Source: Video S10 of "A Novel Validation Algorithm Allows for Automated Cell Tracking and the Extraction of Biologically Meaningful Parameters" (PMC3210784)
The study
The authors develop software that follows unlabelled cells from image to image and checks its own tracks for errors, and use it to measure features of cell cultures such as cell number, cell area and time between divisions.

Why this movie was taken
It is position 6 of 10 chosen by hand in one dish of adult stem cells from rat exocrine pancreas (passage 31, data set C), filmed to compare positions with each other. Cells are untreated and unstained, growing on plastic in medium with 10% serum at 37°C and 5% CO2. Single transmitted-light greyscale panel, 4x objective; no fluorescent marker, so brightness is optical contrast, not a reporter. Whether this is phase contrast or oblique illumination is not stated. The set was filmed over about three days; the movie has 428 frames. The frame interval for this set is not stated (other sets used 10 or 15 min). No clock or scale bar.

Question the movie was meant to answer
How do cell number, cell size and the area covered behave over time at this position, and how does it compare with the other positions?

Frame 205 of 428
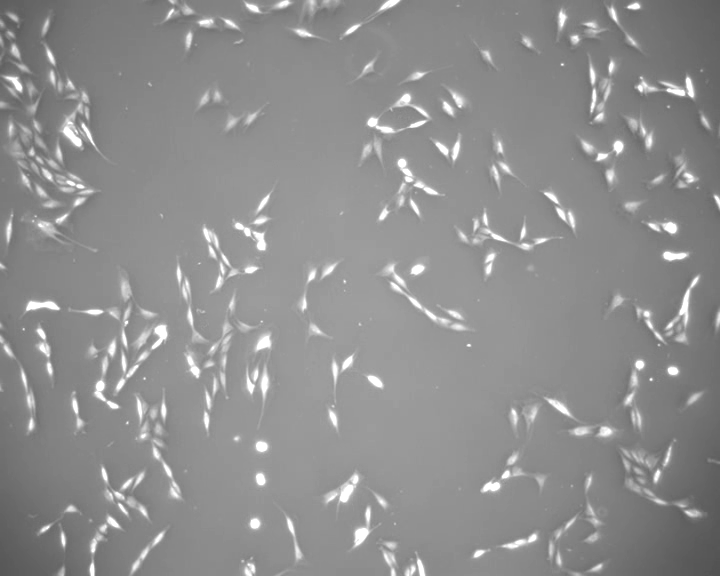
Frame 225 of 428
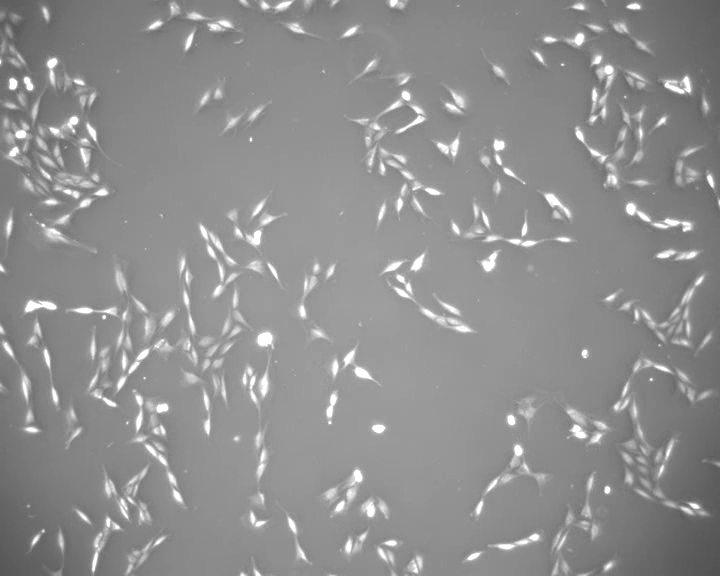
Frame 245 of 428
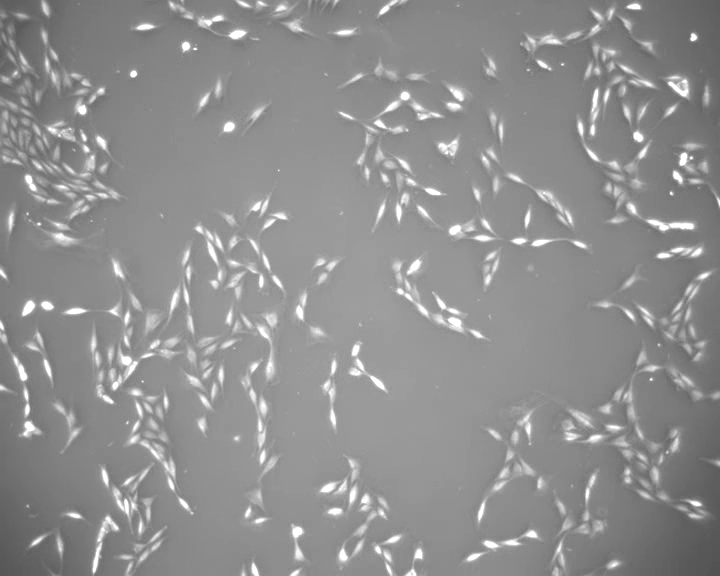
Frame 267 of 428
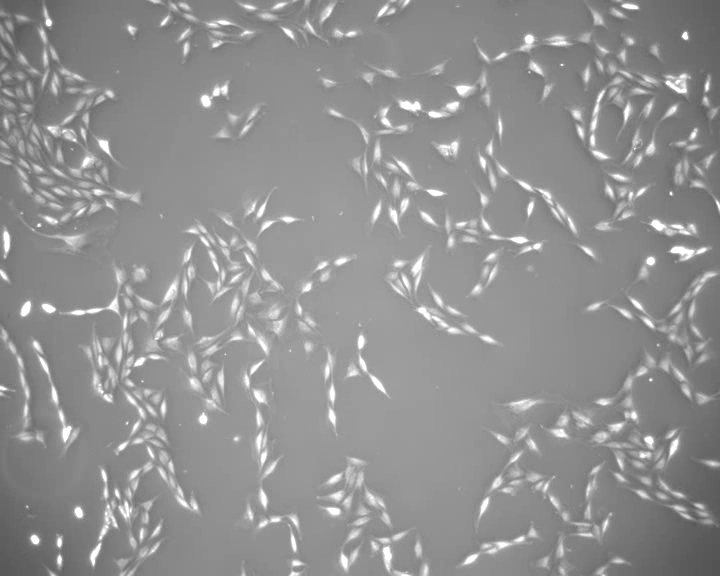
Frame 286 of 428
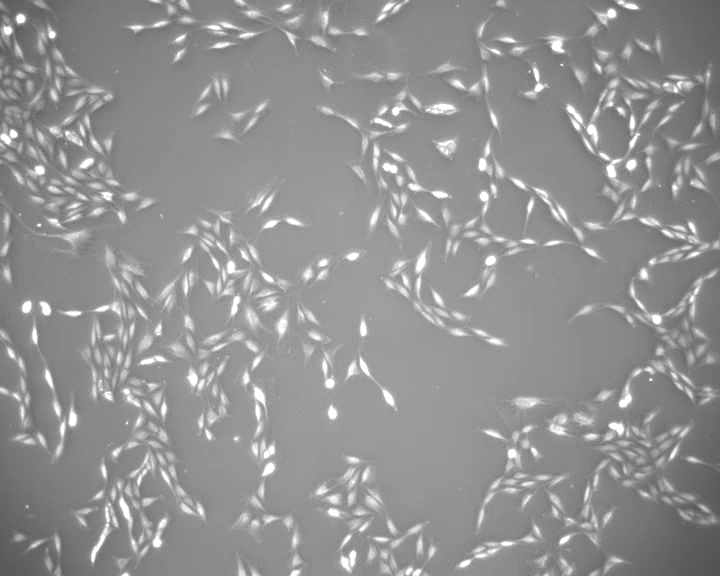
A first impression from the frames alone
Oversized cells keep recurring in one patch, possibly a giant (polyploid) sublineage that still enters mitosis. Seen: a very large bright body at 208-225, larger than ordinary round mitotic cells, is followed in the same place by a broad, dim, granular cell at about 257-293. A large bright body returns by 297, and it and nearby cells give about five round bodies by 304-308. Large flat cells, some with a visible nucleus-like disc, stand there at 354-391. Oversized bright bodies appear at 403-407, and a large sphere at 428. The notes treat these as separate events, but their shared position suggests related cells. Known: failed cytokinesis or mitotic slippage can make tetraploid cells, and these can later divide abnormally into more than two daughters. Inference: one failed division around 205-232 may have founded a large-cell line that recycled at about 300 and again near 400-428. A thick cell with a broad dim skirt sits close to this spot from frame 1 and may be the ancestor. The sampled frames do not prove this lineage.

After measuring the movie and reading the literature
One large cell founds a large-cell family
In this one film of rat pancreatic stem cells, a cell that was already unusually large when filming began gave rise, through seven ordinary two-way divisions, to daughters and granddaughters that were also unusually large; why they are large was not tested.

What cannot be shown comes first: DNA content and nucleus number are not measurable here, and the late large cells were not linked to the family one by one. Polyploidy is therefore an inference.

What is seen is a family. The first reader suspected that oversized cells in one patch were relatives and guessed that a failed division at 205-232 founded them. The kinship holds; the failed division does not. At full frame rate the cells trace to one thick, skirted cell present in frame 1. It rounds at 138 and divides in two. Its daughters round at 220 and 230 and each visibly complete division. Three granddaughters divide almost together at 298-308 and the fourth at 314-320. The 'five bodies from one giant' are three adjacent two-way divisions caught partway. In all, 7 of 7 divisions were two-way; one identity rests on size after a neighbour crossing.

Of seven rounded members, six could be measured cleanly at the lower threshold, and all six exceed the population's 95th percentile in area (115-151 px against a median of 71). Two small neighbours dividing in the same patch were narrower, 8.0-8.2 px against 10.0-10.8, which speaks against a local optical effect. Size was thus regained over three generations.

Several measurements limit the claim. More than half of the large rounding events, 17 of 31, lie outside this patch. In all five positions nearby mitoses are similar in size one cycle apart (r 0.11-0.23), but equally or more so within 30 frames (0.19-0.32), so this cannot separate inheritance from kinship or local conditions. I make no general claim from it. The volume ratio runs from 1.5 to 3 with the method. The founder took at least 137 frames to divide, so speed is not uniformly normal.

Later, one large cell stays rounded for about 20 frames and respreads undivided: slippage or contraction. Two large cells split in two at 408-410, and another is round at the last frame.

An established near-tetraploid clone fits: newly doubled cells often divide multipolarly, not seen here, while long-passaged rat cardiac cells are known to cycle as tetraploids. A larger cell type fits as well. The source figures opened, including Fig 13 for this experiment, show averages, life times and trees, not this family; Fig S1 was not available. The result is one clean pedigree of a known kind.

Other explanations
(a) Failed cytokinesis at 205-232: against the films, both mitoses complete. Under 5%. A failure before frame 1 is untestable.
(b) One giant dividing into five: rejected, three neighbouring two-way divisions. Under 3%.
(c) Overlap of normal cells: rejected for F, A, B, P, R, single isolated round bodies; possible for late crowded ones. Under 5%.
(d) Optical effect of place or focus: small neighbours dividing in the same patch are narrower (2 of 2) and detrending leaves the excess. But saturated video exaggerates thick cells, and the short-lag correlation shows a place effect is possible. About 8%.
(e) Inherited large size without extra chromosomes (cell type, adhesion): fits all the data, about 40%.
(f) Binucleate founder: two-lobed look at 98-110; untested, a version of the ploidy account.
(g) Mitotic slippage at 362-383: could equally be contraction; about 35%.

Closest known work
Nearest, PMC6565746 (opened, passages): cultured mouse and rat c-kit+ cardiac interstitial cells become mononuclear tetraploid, shown by karyotype and flow cytometry, and proliferate beyond 50 passages. Same: long-passaged rodent adult stem-like culture in which tetraploid cells cycle. Differs: heart, ploidy measured, no pedigree in the passages read.
PMC7250578 (opened, passages): newly induced tetraploid DLD-1/RPE-1 cells mostly divide multipolarly, later near-tetraploid with normal centrosomes. Differs: induced, human.
PMC13267767 (opened, passages): 158 lineages after induced doubling in HCT116; proliferative ones first divide bipolarly. Differs: induced; frequent multipolar division and death.
PMC9708068 (search result only): sister symmetry of proliferation, not size.
Left as new: one unlabelled, untreated three-generation pedigree of large cells in rat pancreatic culture; ploidy not shown.

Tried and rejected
Failed division at 205-232; division into five; overlap. First clustering test (p=0.002 in all five) not trusted; with detrending, debris removal and tile-stratified permutation the main movie fell from 30 against 13.6 expected to 20 against 12.9 (p=0.01), and S9 was not significant (p=0.11). Neighbourhood size correlation as proof of general inheritance: dropped, because short-lag correlation is as strong, and in the main movie it persists without the patch (0.158), so this family does not drive it. The S9 patch viewed looked like an ordinary compact colony; the repeated S11 event at (408,346) looked like a persistent ring-like body. First attempt at the statistics gave no output. 'Normal speed' for the whole family: dropped, F took at least 137 frames and only one small-neighbour family was timed (96-102 frames).

